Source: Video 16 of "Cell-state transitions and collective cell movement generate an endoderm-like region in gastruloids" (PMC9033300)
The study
The authors grow small 3D aggregates of mouse embryonic stem cells (gastruloids) in FGF and Activin, with a pulse of the Wnt agonist Chiron from 48 to 72 h after plating, and use live imaging and staining to follow cell states and cell movements.

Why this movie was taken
It maps cell movement in one live gastruloid, filmed near its midplane by two-photon microscopy. The cells carry E-cadherin-GFP, a cell-cell adhesion protein, shown in inverted grey (darker means more signal). Sulforhodamine B in the medium outlines the cells; that channel is not shown, but the arrows are the local velocities computed from it by optical flow, after registration to remove rapid rotation and drift of the whole aggregate. Arrow colour is not explained; it seems to follow direction (blue up, red down the image). The dark round blobs are not identified for this channel. Single panel; printed clock from 76 h to 89 h; scale bar 50 µm.

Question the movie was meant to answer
How do cells move within the aggregate over this period, and how does that movement relate to where E-cadherin is found?

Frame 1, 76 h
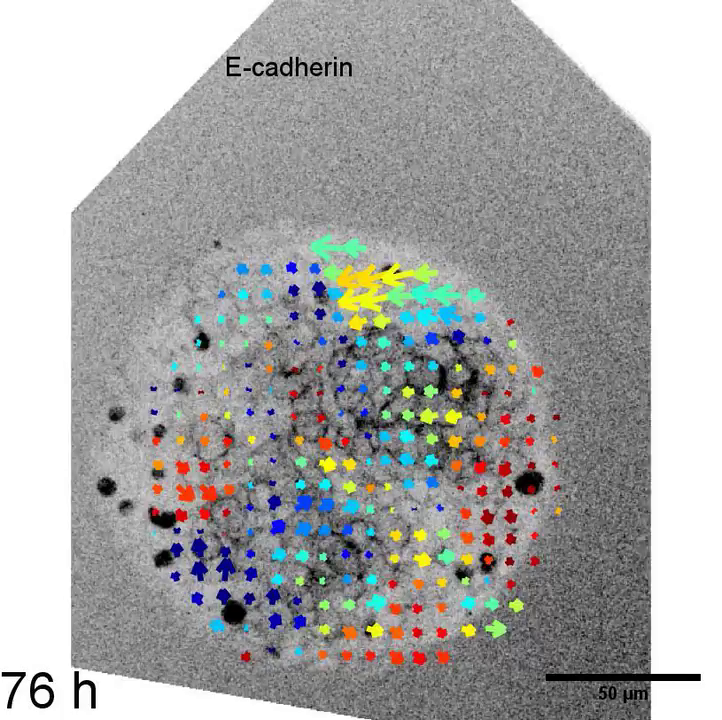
This gastruloid is a ball of mouse embryonic stem cells, roughly 155 µm across, filmed about 4 h after its Wnt-activating Chiron pulse ended. In such aggregates Wnt, FGF and Activin signalling push cells toward primitive-streak-like and mesodermal states. E-cadherin binds neighbouring cells at their junctions and couples to cortical actin, so its level influences how firmly cells cohere and whether they sort or exchange neighbours. The movie asks whether cells move as coherent streams, and whether those streams respect E-cadherin territories.

E-cadherin is already uneven. Interior cells carry it as a patchy mesh of cell outlines, with the strongest junctions in an off-centre cluster and a weaker patch across the aggregate, while much of the rim has little. Optical attenuation would tend to dim the deeper centre, so the poor rim probably reflects cells with less E-cadherin.

Movement is not yet organised across the whole aggregate: most interior vectors are short and change direction over a few cell widths. The exception is a fast tangential stream in the E-cadherin-poor margin beside the rich cluster, with smaller local flows elsewhere near the edge. One time point cannot show whether this stream persists. The compact round bodies are mostly peripheral. In the companion recording of this gastruloid some of them are filled with sulforhodamine B, which intact cells exclude, so they are probably dying cells or debris.

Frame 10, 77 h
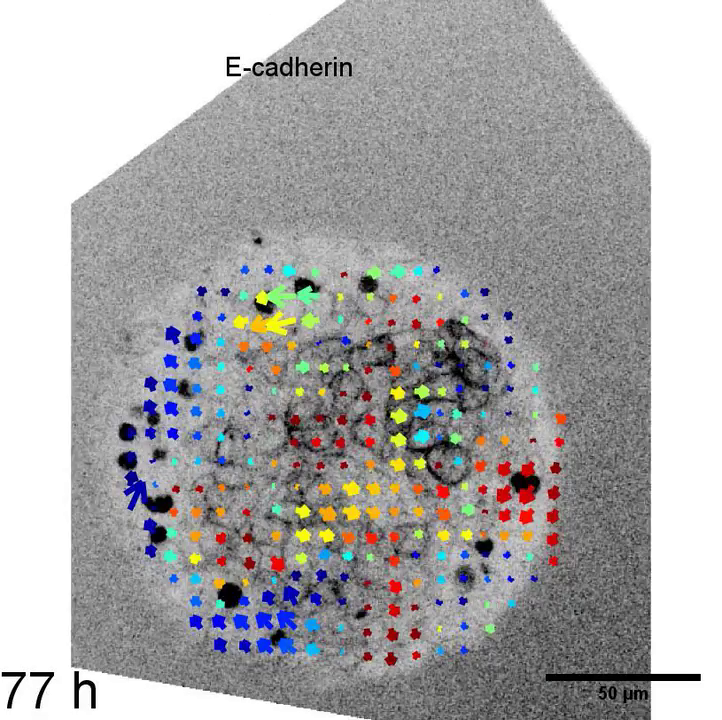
Movement is becoming collective at the margin. The fast stream in the E-cadherin-poor rim beside the rich cluster was not a momentary fluctuation: it persists for much of the hour, spreads along the rim away from the cluster, then shrinks to a few long vectors. On the adjoining flank, rim cells travel the other way, toward that stream, so the two flows converge. Between them, cells in the central E-cadherin mesh move slowly inward and then on toward the far side, which suggests partial recirculation. Cells exchanged with other planes could also balance the convergence.

The E-cadherin-rich cluster stays in place near the rim, moving slowly, and its cells now show strong, continuous, often rounded outlines, while the opposite patch has faded. Strong junctions probably hold these cells together while less adhesive neighbours slide past. Whether E-cadherin is being redistributed is uncertain, because different cells may also have rotated into the plane.

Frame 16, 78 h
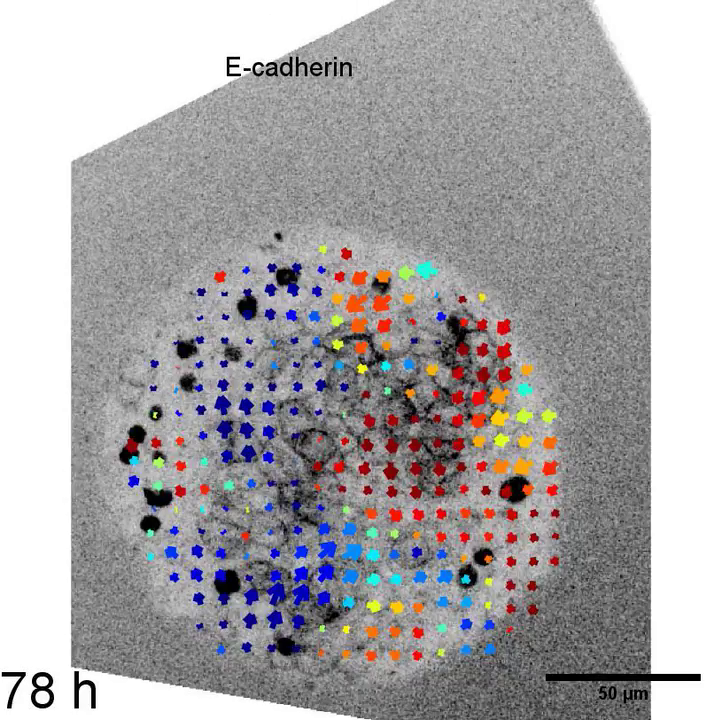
The fast marginal stream dies out, and broad, slower opposing flows replace it. Its remaining long vectors shorten and disappear, so the stream lasted about two hours at most. Cells on the cluster side, including many in the E-cadherin-rich cluster, now travel away from the rim where it ran, while cells on the opposite flank move toward that rim. The boundary between the flows crosses the E-cadherin mesh, so motion does not simply follow E-cadherin level. Opposed halves could reflect leftover whole-aggregate rotation, but the other two sides lack matching flow, so internal shear probably contributes.

The cluster is no longer nearly stationary, although its darkest tip stays near the rim. Its rounded outlines have broken into a finer, patchier mesh, and junctional signal has strengthened between the centre and the far side. Cells may be remodelling contacts as they exchange neighbours, or different cells may have entered the plane.

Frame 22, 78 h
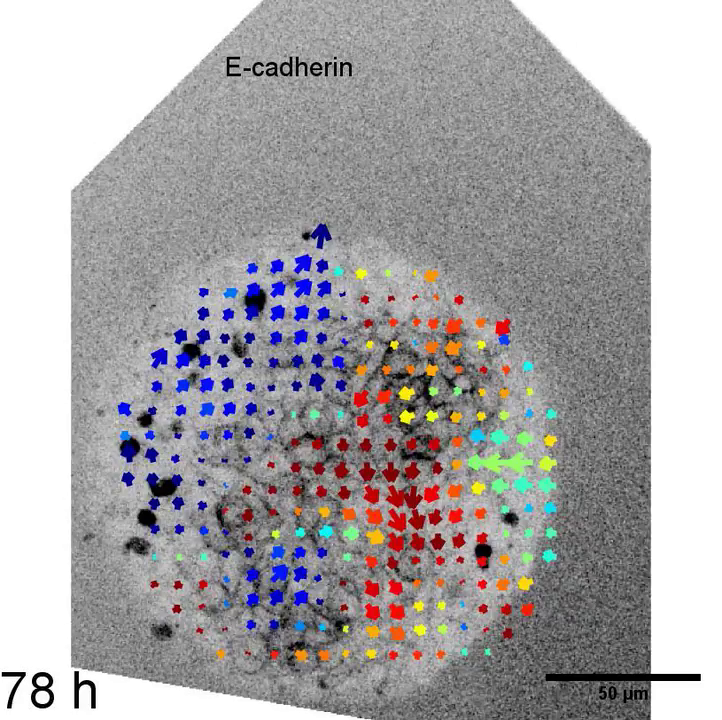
The opposing flows persist, and the right-hand one, on the cluster side, focuses into an interior stream. Its fastest cells now lie just beyond the E-cadherin-rich cluster, in weaker mesh, and run away from the cluster toward the far rim. Beside them, cells from the E-cadherin-poor flank push inward almost at right angles, and this inflow builds over the interval. Whole-body rotation would be fastest at the rim and would not drive rim cells inward, so these features strengthen the case for internal rearrangement, though some rotation could remain on the opposite flank.

The cluster's cells move more slowly and in mixed directions. Its dark tip has left the rim, and the strongest junctions now form a compact mesh set further inside. Cohesive cells may be drawing together while less adhesive neighbours stream past, but exchange between planes could also contribute, and some round bodies have disappeared from this section. Near the former fast-stream rim, cells briefly speed up again, now pointing obliquely inward rather than along the rim, and then slow, so individual streams remain short-lived.

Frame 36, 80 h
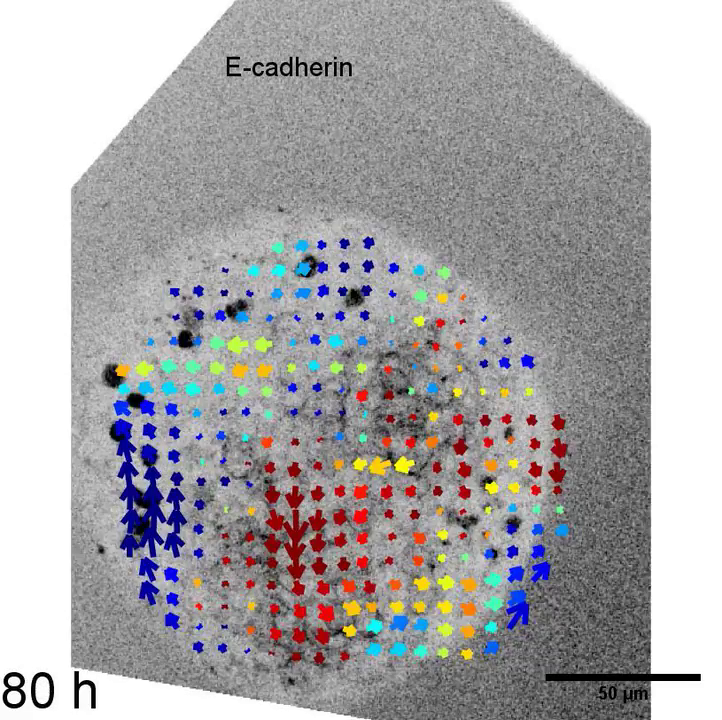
Cells are recirculating more clearly: an interior stream runs toward the rim while cells on the E-cadherin-poor margins return the other way. The earlier interior stream and the broad opposing flank flow first weaken. Flow then builds at the bottom-left rim and accelerates up that flank, where round bodies drift the same way at several micrometres per hour, while a new fast interior stream runs antiparallel to it. A weaker return flow on the lower right rim gives the lower half roughly two opposed swirls, which rigid rotation cannot produce. Differences in adhesion or surface tension could probably drive such flow, but this movie does not measure forces.

E-cadherin meanwhile becomes polarised. Its junctional signal in the upper half falls by about 40%, and the upper edge of the mesh retreats from about 35 to 55 µm below the rim, while the lower half loses little. The upper-right cluster stays comparatively slow and in place as its rounded outlines, clear midway, blur and fade, so its cells are probably losing or remodelling junctions where they are, or slowly leaving the plane. The new stream runs through E-cadherin-bearing mesh, so a cell's E-cadherin level does not by itself fix its speed. The streams peak and already ease in the interior, so they remain pulses.

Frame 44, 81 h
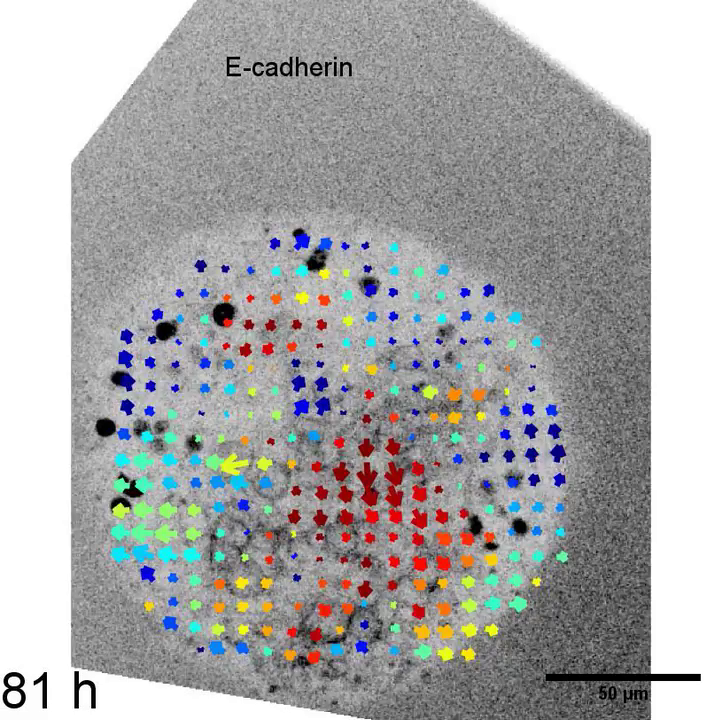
The recirculation reorganises: the downward interior stream moves about 30 µm toward the E-cadherin-rich cluster instead of fading out. The old stream slows and broadens, then cells just below the cluster speed up and head toward the lower half. Right-rim cells, which first moved the same way, slow and then reverse. With cells fanning out toward the lower right margin, this nearly closes a swirl on that side. The opposite flank loses its fast tangential climb, and its cells turn outward. Because the margin there does not clearly bulge, cells probably turn along the rim or leave the section.

E-cadherin outlines keep fading in the upper-right cluster, after a clear spell midway, and the mesh edge there retreats further from the rim. In the lower half some contacts sharpen, including rings near the bottom rim, but total junctional signal there hardly rises. The loss above is therefore not matched by a gain below, which favours junctions being lost in place, or cells slipping out of the plane, over adhesive cells being carried down by the stream. The cells cannot be traced individually here. Since the stream now borders the cluster and crosses mesh, rich E-cadherin does not mean immobility.

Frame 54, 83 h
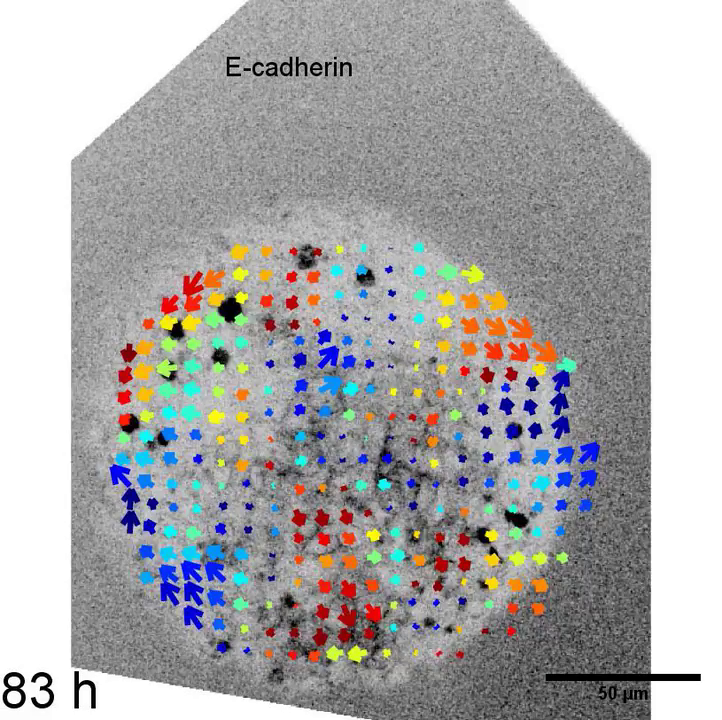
The recirculation spreads from one side to both, and its fastest cells shift from the core to the margin. The downward stream below the cluster slows and breaks into weaker branches toward the lower rim. Meanwhile, cells just above the centre accelerate toward the upper rim, then veer and slow. Right-flank cells climb strongly, and late in the interval upper-rim cells on both sides descend while lower-left cells climb. Rim flows thus converge on both flanks as interior cells part toward top and bottom. Rigid rotation cannot give this mirrored pattern. The swirls do not close, because equatorial cells head outward rather than back inward; the section does not widen, so some of these cells probably turn or leave the plane.

The strongest E-cadherin junctions now lie near the centre, among slow cells, while the lower-left mesh has thinned and the bottom rings have given way to a patchy signal that persists at the lower pole. Firm adhesion may favour a slow core with a more fluid, E-cadherin-poor margin, but the lower branch still crosses mesh and cells above the centre move the opposite way, so direction hardly follows E-cadherin in this interval. Plane changes could also explain the shifting junctions.

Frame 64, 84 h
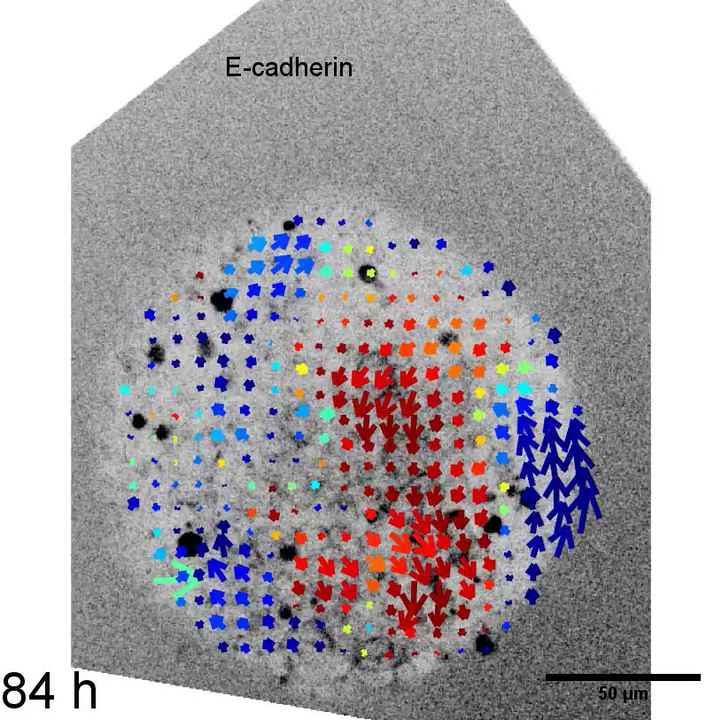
Recirculation now concentrates on one side as a strong shear between the E-cadherin-rich interior and the E-cadherin-poor margin. Cells above the centre, previously heading toward the upper rim, slow, reverse and join a long downward stream to the lower right. Right-flank cells accelerate upward beside it, while the descending upper-right rim flow fades. The interior stream peaks late and eases slightly; the rim stays fast. Left-flank cells at first climb as strongly as those on the right, then slow and become mixed, so the two-sided circulation ends lopsided. Turning between the right-hand streams remains weak, so closed loops are not shown and exchange with other planes is possible.

The stream carries much of the densest E-cadherin mesh, so my earlier suggestion of a slow adhesive core no longer holds. Here the flow reversal roughly follows the edge of that mesh. Its junctions may help cells move together while the margin slides past, but this movie does not show that adhesion drives the flow.

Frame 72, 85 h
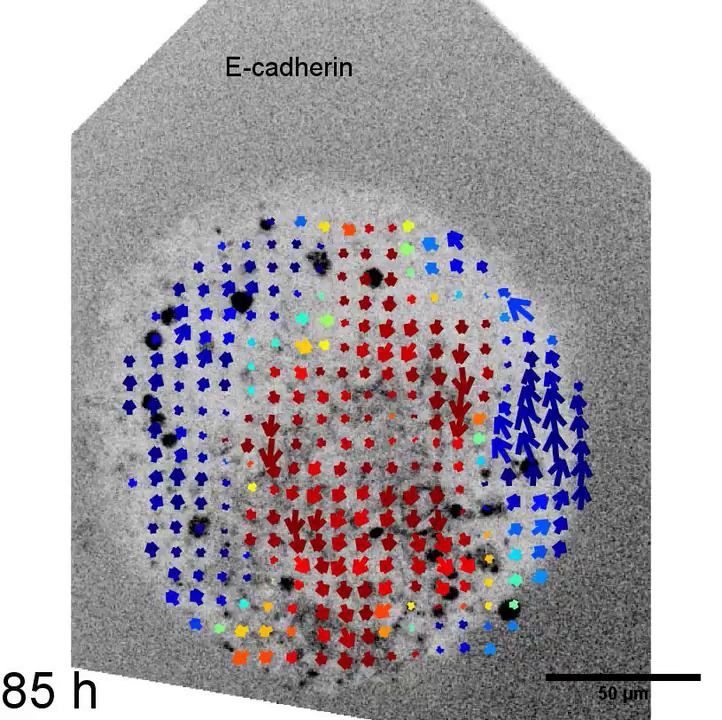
The lopsided shear becomes a two-sided circulation: E-cadherin-bearing interior cells descend as one broad column while E-cadherin-poor cells on both flanks climb. The lower-right stream first swings toward the right flank, then weakens, as descent strengthens nearer the midline. The left flank, previously slow and mixed, becomes coherent. Right-flank cells remain fastest, though they ease slightly.

By 85 h the flows also connect better. Flank cells veer inward near the upper rim, where central cells now move down, and the column reaches the lower rim and appears to spread. This mirrored pair of nearly closed swirls strengthens the case for recirculation within the section, which I had called unproven, although exchange with other planes remains possible.

Cell speed does not track E-cadherin: central mesh moves slowly, with faster descent near both its sides. Direction matches it better. A difference in tension between aggregate regions could probably pull the margin along, with the cohesive interior returning, but no force is measured here.

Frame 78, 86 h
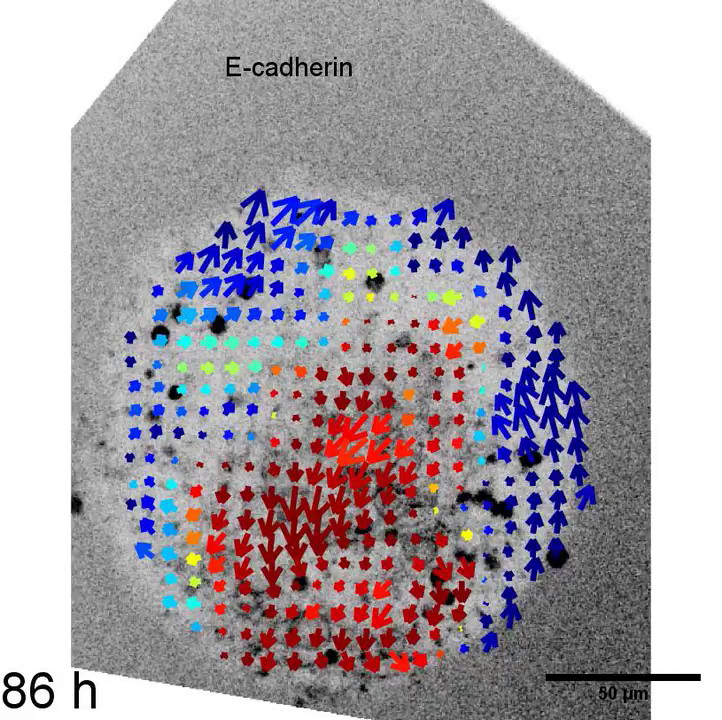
The two-sided circulation persists and strengthens, with its fastest descent now left of the midline. The column gathers there into a broad stream, and late in the interval a second fast group of cells near the centre moves diagonally into it. The left swirl is now better connected: upper-left interior cells, earlier climbing, turn inward toward the column, while lower-left cells turn outward from it to the weaker climbing margin. On the right, climb extends along nearly the whole flank.

The inflow at the upper rim did not last. Those cells now move outward, strongly on the left, and the inward turn has dropped deeper. With lower-rim cells also heading outward, the section may be lengthening slightly, or cells may be leaving the plane.

E-cadherin mesh lies mainly in the centre and lower half, largely within the descending domain. The upper region has been poor since about 81 h, before this circulation was established, so the flow did not create that asymmetry, although it could still be carrying the remaining adhesive cells toward one side. Changing planes could mimic this. Within the mesh, the dense lower-right part remains slower, so E-cadherin still predicts direction better than speed.

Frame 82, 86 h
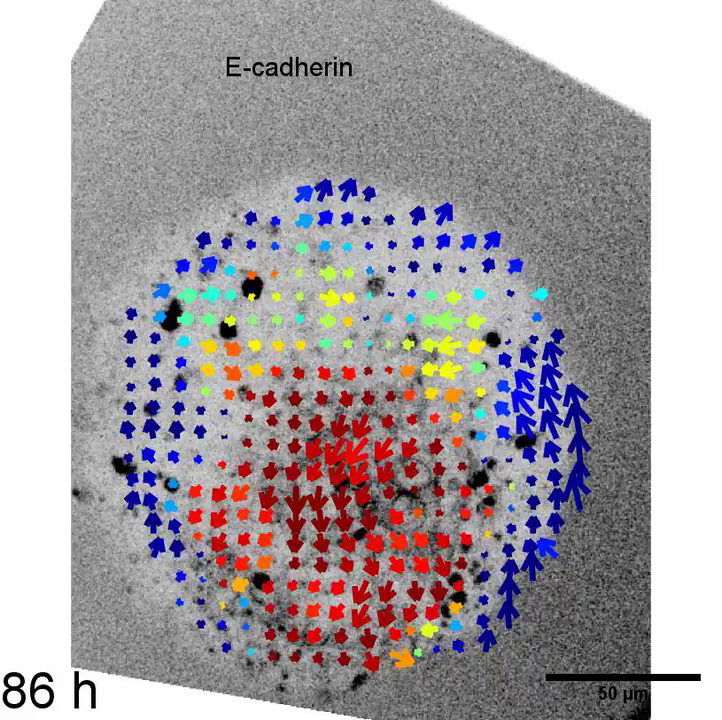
The two-sided circulation becomes more complete, even as its fastest parts slow. The climbing burst in the upper-left cells fades. Cells there turn inward and down, while upper-right cells move inward from the other side, so both flanks now feed the central descent. The left-of-midline stream weakens, and its cells spread toward both lower flanks. Left-flank cells climb more coherently, including at the lower left, though still more slowly than those on the right. These paired turns support recirculation within the section. The outward motion at the upper rim shrinks to a slow cap, so the lengthening I suggested was at most brief.

E-cadherin mesh still lies mostly within the descending domain, and curved, continuous outlines are now clearer just right of centre, where cells move slowly. These cells may be consolidating their junctions while neighbours flow around them, but a changed plane could also reveal such contacts. The E-cadherin-poor right margin remains fastest, consistent with a more fluid edge.

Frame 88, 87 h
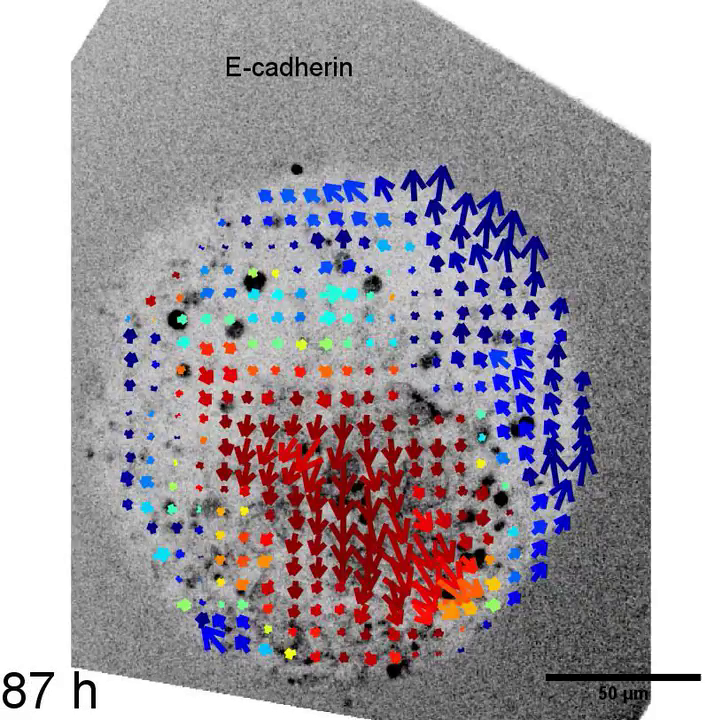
The circulation swings back to its right side: a faster interior descent now faces a right-flank climb that extends over the upper shoulder. The left-of-midline stream broadens, then cells progressively nearer the lower right accelerate, fanning toward that rim and slowing abruptly just inside it. Beyond, slower cells turn outward and then up, so the lower turn is better connected. The upper turn is not: upper-right cells that moved inward have reversed and now climb outward, while upper-rim cells drift left. The left-flank climb weakens, so the paired closure I described was temporary. Outward flow at the upper right and lower right suggests slight lengthening or exit from this plane.

The fast stream now crosses the dense lower-right E-cadherin mesh, previously its slower part, so cohesive cells can move quickly as a group. Mesh still lies mostly within the descending domain. A dark junctional streak has appeared near the right-hand shear boundary, perhaps a reinforced contact or one newly in plane.

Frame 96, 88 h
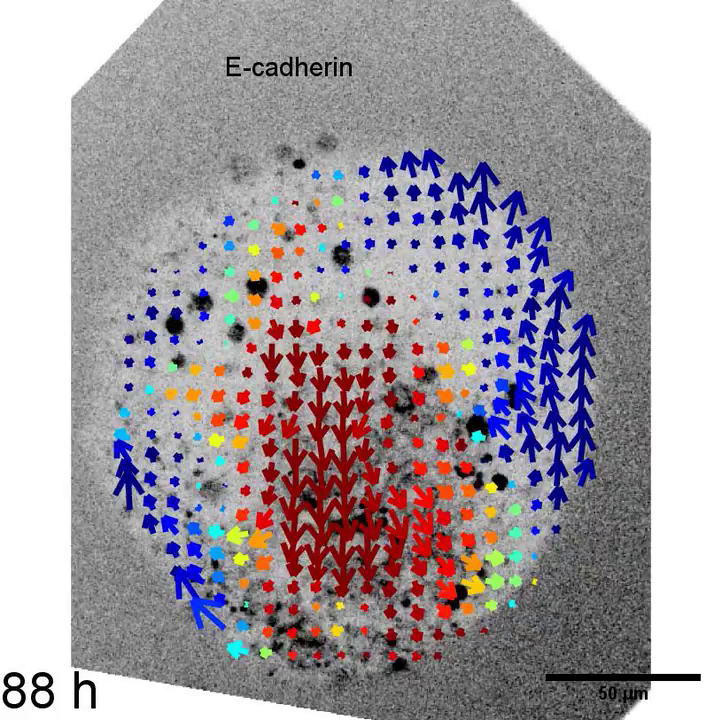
The circulation becomes two-sided again as the descent shifts back from the lower right to the midline and lengthens. The fast fan toward the lower right weakens step by step, while cells in a central column accelerate from just above the centre. Near the lower rim, this column slows abruptly and divides: some cells veer left toward a strengthening lower-left climb, others veer right toward the still-fast right flank. Closure at the top remains partial: upper-left interior cells begin to descend slowly, but upper-right cells still move outward, and no velocities cover part of the upper-left margin.

The column crosses E-cadherin mesh and then stalls at patchy E-cadherin-bearing contacts along the lower rim, so E-cadherin again matches direction better than speed. Cells there may resist being displaced, though the rim itself also forces incoming cells to turn. The dark streak near the right-hand boundary now looks like curved cell outlines, favouring a changing view or remodelled contacts over a lasting reinforced junction.

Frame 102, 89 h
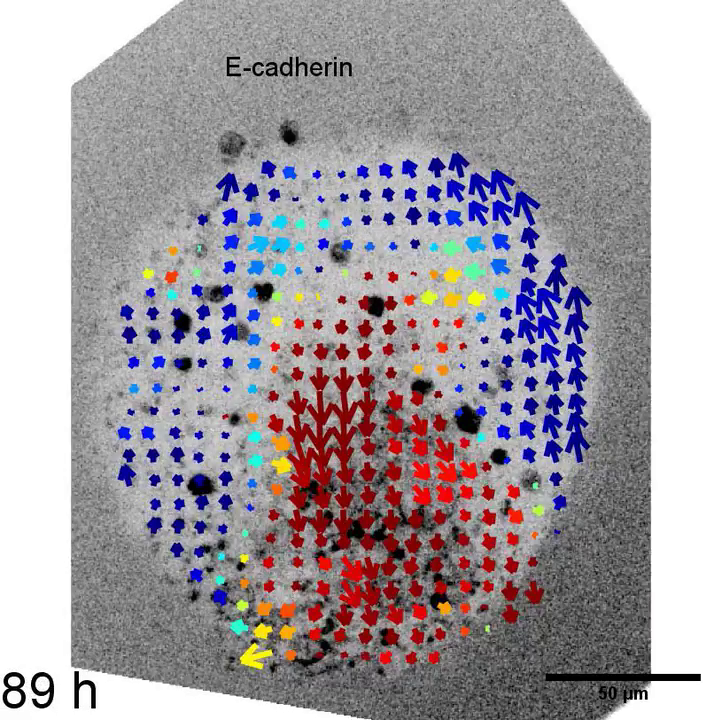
The circulation persists and closes better at the top, while its lower right turn opens. Upper-left interior cells now move toward the midline, and upper-right cells veer inward from the still-fast right flank, so both sides feed the descent. Below, the column pushes right of the midline almost to the lower rim, then slows and shortens, and lower-right cells that had been turning outward now descend. The fast lower-left climb fades into a slower, broader rise along the left flank. Both poles move outward, and the section has become slightly longer along the flow axis than across it, about 190 by 178 µm. Some of this outward movement is therefore probably real lengthening, the start of axial elongation, although cells may also leave the plane.

The column advanced through the patchy E-cadherin contacts at the lower rim, so the resistance I suggested there was not lasting. E-cadherin mesh now fans from the centre to the lower rim, mostly within the descending domain, whereas the upper region and right flank remain poor. Junctional signal in the lower half has risen by more than a third since 84 h, while descent persisted, so the flow has probably helped gather adhesive cells toward this pole. It cannot explain the earlier loss from the upper half, most of which came before 82 h. Untracked cells, changing planes and altered expression leave the cause open.

